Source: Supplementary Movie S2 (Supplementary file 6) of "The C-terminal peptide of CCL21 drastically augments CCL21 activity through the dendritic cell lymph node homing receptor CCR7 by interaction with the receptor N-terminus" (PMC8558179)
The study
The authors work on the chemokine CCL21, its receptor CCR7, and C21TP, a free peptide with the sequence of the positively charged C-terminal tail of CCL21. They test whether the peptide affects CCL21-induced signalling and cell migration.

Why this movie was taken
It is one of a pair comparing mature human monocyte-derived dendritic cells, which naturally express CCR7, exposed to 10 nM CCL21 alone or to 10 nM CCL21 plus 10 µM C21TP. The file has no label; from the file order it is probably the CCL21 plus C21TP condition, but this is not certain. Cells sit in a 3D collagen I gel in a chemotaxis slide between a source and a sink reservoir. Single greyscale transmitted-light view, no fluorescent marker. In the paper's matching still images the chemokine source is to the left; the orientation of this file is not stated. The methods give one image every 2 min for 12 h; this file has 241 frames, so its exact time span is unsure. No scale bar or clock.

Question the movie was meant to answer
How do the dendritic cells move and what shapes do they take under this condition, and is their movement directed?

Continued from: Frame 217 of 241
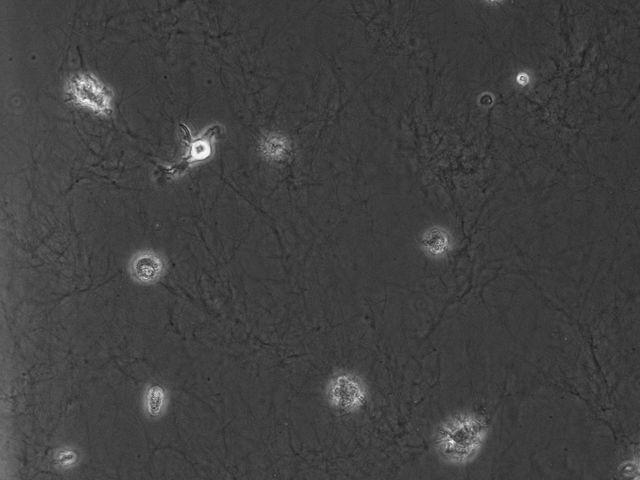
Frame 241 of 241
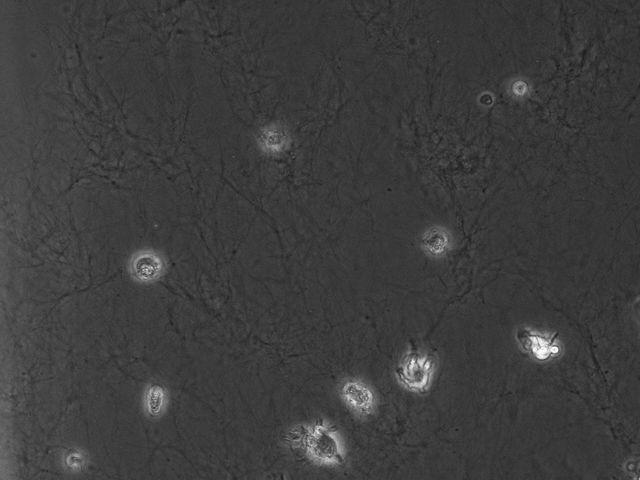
The dendritic cells end the movie still running the same cycle: several fronts compete, one takes the body, and the cell compacts and restarts. The lower-right cell, which had just lost a long arm, fans out leftward under the granular cell, then splits into an upward arm and a very long left arm. Its body holds at the junction until the upward arm is withdrawn, then streams left and gathers quickly behind fresh fingers. The earlier arm loss was therefore a reversible pause, and actomyosin contraction probably drives this late catch-up.

The three-armed cell narrows to left-facing fronts and exits, following its upper-left neighbour. A right-edge newcomer travels up-left as a blurred column, then sharpens with a rear knob, so it probably changed depth; another climbs up-left from below. The granular body near the top stays round and puts out no arms; a shed piece without its own polarity or a stationary cell would both look like this.

Overall, movement is strongly biased leftward while round cells stay put, fitting chemotaxis if the source is left. Any C21TP effect needs the paired movie.

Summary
Mature dendritic cells crawl through collagen by sending out several arms, letting one take the body, and withdrawing the rest. Actin growth probably drives the arms and actomyosin contraction the rear; neither is labelled. CCR7 sensing of CCL21 probably biases which front wins. At 2 min per frame the movie lasts about 8 h, but the interval is unconfirmed; if it spans the stated 12 h, each step is 3 min.

At frame 1 most cells are branched and point in various directions, and over the first 15 frames the average drift is more downward than leftward. By frames 22–38 (about 0.7–1.2 h) leftward fronts dominate and bodies follow; from about frame 40 on the mean leftward step is about twice that of the first 40 frames. Through frames 45–81 (1.5–2.7 h) cells stall, release their rears and run, and two in turn pass over the left round cell. The field thins as cells leave, mainly leftward. Newcomers enter from the right and lower edges, a few from about frame 34 and most from frames 95–163, and repeat the cycle, passing stationary cells without carrying them. Between frames 111 and 112 the right-centre round cell abruptly loses its bright rim and stays dim. Around frame 190 (6.3 h) compact cells with short fingers travel steadily. At frame 241 (8 h) the cycle still runs, while several round cells remain where they began.

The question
The cells move as individuals in bursts, switching between branched stars, fans, spindles and compact spiky bodies, and their movement is directed: of 40–50 automatically tracked cell paths with clear net displacement, 94–98% ended further left than they began. Stationary round cells and fibres shift by only a few pixels, which rules out gel drift or flow. The bias is not absolute, since the far-right cell climbs out through the top between frames 65 and 102.

The paper's companion movie, tracked the same way, shows no such bias: about half of its movers (43–57%) end further left, and its cells are rounder, often clumped, and more wandering. One of the two conditions therefore steers the cells far better. Files are unlabelled, but in other work 10 nM CCL21 alone is a weak attractant [PMC8836243] and C21TP boosts CCL21-driven dendritic cell chemotaxis [PMC12771625], so this movie fits the peptide condition with the source at left. One field per condition, differing in cell density, and an unstated source side leave that as an inference.

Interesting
1. The longest arm often loses. Near frame 134 two cells reel in long left arms after their bodies enter upward ones. In other work the arm taken by the microtubule-organizing centre wins and the loser contracts as its microtubules depolymerize [PMC7265309]; pore size may also matter. Near frames 193–197 one arm is apparently not reeled in and rounds up behind the cell, probably a torn-off piece. I am confident of the arm behaviour, less so of the tearing, and not of the cause. Imaging nucleus, centrosome, membrane and myosin in gels of different pore size would test it.

2. Cells round up, then usually resume leftward travel (frames 65–81, 152–163, 217–241). A sustained gradient may restore polarity, or cells may keep internal memory or follow matrix tracks. The pattern is fairly clear; the cause is not. Removing or reversing the gradient during a pause, with fibres imaged, would separate these.

3. Some cells never travel, and they differ. The granular cell reshapes all through the movie without contact, so it is active but goes nowhere. The right-centre cell keeps one small knob, then collapses in contrast within one step at frames 111–112 without being touched, probably by dying. Others may have low CCR7 or be stuck. Their immobility is certain; the reason is a guess. CCR7 staining, a viability dye and calcium imaging during CCL21 addition would test it.

